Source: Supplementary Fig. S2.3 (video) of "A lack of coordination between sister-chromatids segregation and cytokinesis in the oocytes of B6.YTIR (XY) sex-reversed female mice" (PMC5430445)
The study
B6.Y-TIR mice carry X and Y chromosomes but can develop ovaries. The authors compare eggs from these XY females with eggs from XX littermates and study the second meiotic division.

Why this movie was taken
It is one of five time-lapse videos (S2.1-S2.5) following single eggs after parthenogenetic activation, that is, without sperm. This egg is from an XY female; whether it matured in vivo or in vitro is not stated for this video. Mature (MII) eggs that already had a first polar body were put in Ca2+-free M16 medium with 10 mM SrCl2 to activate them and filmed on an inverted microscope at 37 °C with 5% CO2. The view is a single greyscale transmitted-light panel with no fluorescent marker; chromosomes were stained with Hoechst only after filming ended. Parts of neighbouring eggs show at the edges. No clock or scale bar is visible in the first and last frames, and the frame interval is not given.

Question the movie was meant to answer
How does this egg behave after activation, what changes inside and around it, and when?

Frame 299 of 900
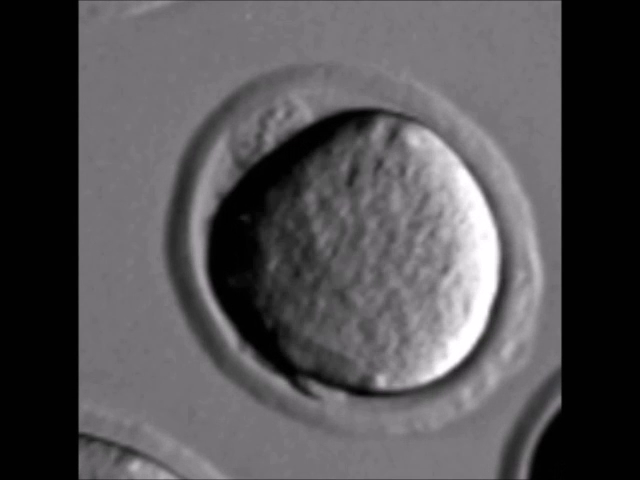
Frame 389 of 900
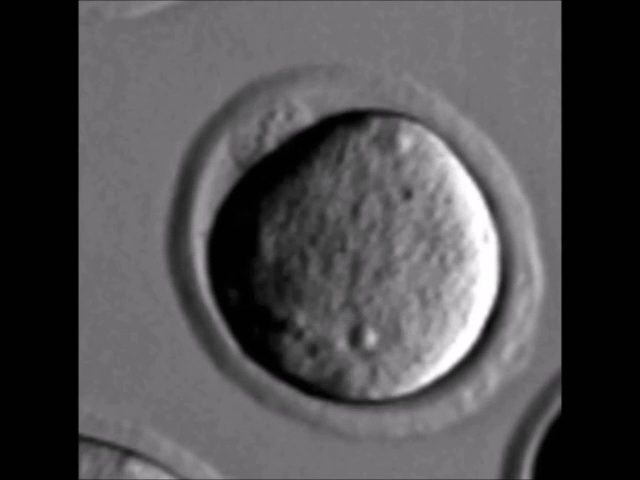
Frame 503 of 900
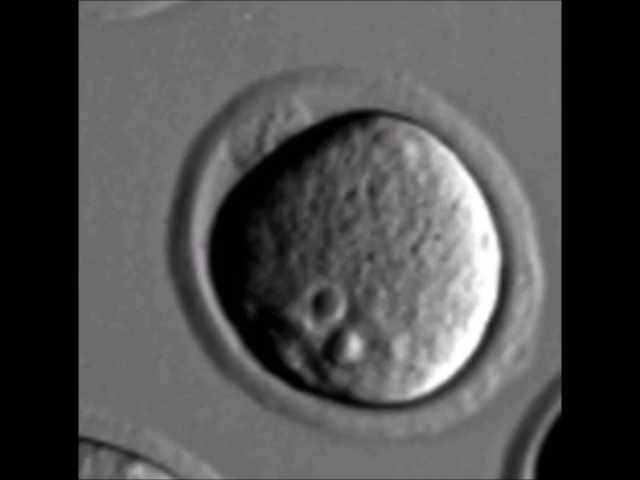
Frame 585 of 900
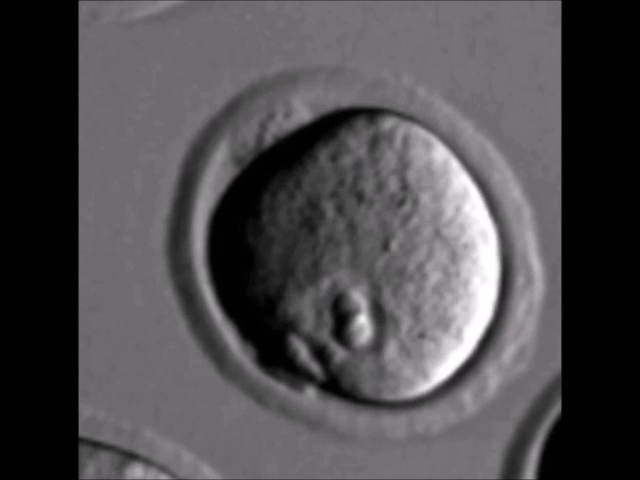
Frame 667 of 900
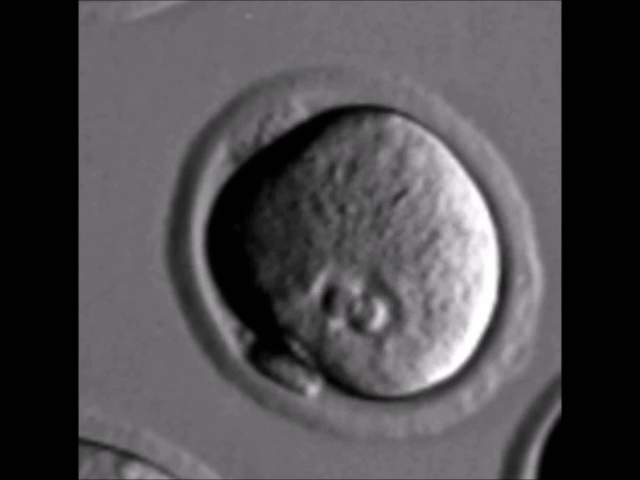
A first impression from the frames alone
Furrow appears, the edge smooths over, and a flattened lobe emerges much later at nearly the same site. Seen: a one-sided cleft with a pointed projection (280-306) becomes two-notched (331-357). The outline is then nearly smooth (382-535), with folds persisting inside it, and a lens-shaped lobe comes into profile from 560-585 and enlarges in view to about 667. The presumed nuclear bodies form during the smooth period. Inference: a polar body cut off early may have lain above or below the focal plane and then rolled into view. The alternative is that the furrow regressed and the lobe was pinched off late, after nuclei began to form, which would uncouple cytokinesis from meiotic exit and could trap chromatids in the egg. The ghost of the first polar body and the zona marks hardly change position when the lobe appears, so a large roll of the whole contents is not obvious, although the egg could turn inside the zona.

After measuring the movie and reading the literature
Egg's second polar body furrow hides, then reappears
In one filmed egg from an XY female mouse, the edge starts to pinch before nuclear bodies are visible and then looks smooth, and a small side cell shows only later; a crease traceable for most of that time suggests, but does not prove, one drawn-out division rather than two.

After strontium activation an egg should halve its chromosomes once more and discard one set in a small second polar body before its nucleus reforms. In this single egg from an XY female the order looks disturbed. Did a furrow appear, vanish and return, or was one division seen from a poor angle? No z-stack, membrane dye or usable roll marker exists to settle it, and my attempt to measure roll gave no verdict.

The observation holds. The file contains about 100 real time points. After the first polar body lyses at about frames 229-239, a one-sided cleft opens at the lower left at 257-283 and becomes a two-notched hollow by 329-365. The egg radius there falls from about 132 to 117 pixels, returns to 131 by frame 383 and 134 by 417, and falls to 105 by 679 as a flattened lobe takes shape outside it. Nuclear bodies are visible from 383-391. There is little drift and no splice when the lobe appears.

The smooth interval is less empty than described. Just inside the edge a dark crease exceeds the control arc in 29 of 34 time points from 337 to 633, but in 0 of 3 at 391-409, across which it also shifts about 15 pixels. Arc kymographs lead it into the final groove between egg and lobe. The lobe's outer border hardly moves; the egg withdraws from it. I favour one drawn-out division whose cleft left the profile (about 55%). Real regression with renewed furrowing (about 30%) is supported by the gap and the quick refilling. Nuclear bodies cross in projection, but migration would do the same as roll.

None of the 4 other comparable movies repeats it: the XX egg keeps its polar body in profile, and the other XY eggs make none or divide symmetrically.

The paper already states that in this video two pronuclei formed before the second polar body was extruded, and draws the uncoupling conclusion. It does not mention the early furrow in what I read. Its average timing puts extrusion before pronuclei in XY eggs; if filming began at activation, the early furrow fits that better than the late lobe, though first-polar-body timing fits less well. So the published order may, for this egg, describe when the lobe became visible rather than when division began. One-sided furrows and a collapsing spare protrusion are normal steps in mouse eggs.

This is a caution about one illustrated example, not a new phenomenon. A z-stack with a membrane dye over frames 355-430 would decide it.

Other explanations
1. True regression of the first furrow, then a fresh late furrow after nuclei formed (~30%).
For: no cleft above control in 3 of 3 time points at 391-409; outline refills within ~4 time points (355-383); the egg side then retreats steadily; the paper says the polar body came out after the pronuclei.
Against: the crease is back near the same place by 417-427, long before the lobe shows in profile.

2. The early cleft is only the spindle-midzone dimple or a collapsing spare protrusion, and the lobe is a separate event nearby (~10%).
For: normal eggs make both.
Against: shared site and cleft line.

3. Polar body sealed by ~365 and later carried into view by egg roll. A sub-case of the best explanation, not separable.
For: nuclear bodies cross in projection at about 571-661 and the lower one moves ~48 px between 489 and 733; a right-edge surface mark fades after ~489-517.
Against: PB1 ghost fixed; nuclear migration explains the bodies equally well.

4. Focus change, splice or first-polar-body debris (~5%).
Against: no jump, little drift; PB1 lies elsewhere and lysed at ~229-239.

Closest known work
Nearest: PMC5430445 (source, opened). Same: late second polar body after two pronuclei in this egg, read as uncoupled cytokinesis. Left as new: an earlier furrow at the same site before nuclear bodies are visible, and a crease that mostly persists between.

- PMC3179692 (passages opened). Same: in SrCl2-activated mouse eggs the second polar body begins with a unilateral furrow beside a protruding cap. Differs: normal eggs; no smooth interval or late lobe in the passages read.
- PMC8448345 (passages opened). Same: ingression between two protrusions, one of which collapses; ring closure around 55 min in control. Differs: normal eggs; no late reappearance in the passages read.
- PMC2746308 (abstract opening only). Ectopic polar body extrusion induced by sperm chromatin after delayed activation; different cause.
- PMC11989818 (abstract opening only). Human second polar bodies change shape after extrusion; no furrow loss stated.

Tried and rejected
- Optical flow of cytoplasmic granules to measure egg roll: texture correlation 0.3-0.85 and random flow sign, so no verdict.
- Right-edge surface mark as a roll marker: it fades and cannot be followed.
- Template tracking of both nuclear bodies: reliable only for the lower one; several second peaks are false.
- First cleft-contrast search clipped at its angle limit; repeated with a wider window and a control arc.
- S3.3 as a fluorescent control: focal plane jumps.
- Splice, drift and focus artefacts: not supported.
- My first draft gave the lower body's travel as ~36 px; the tracked positions give ~48 px (489 to 733).

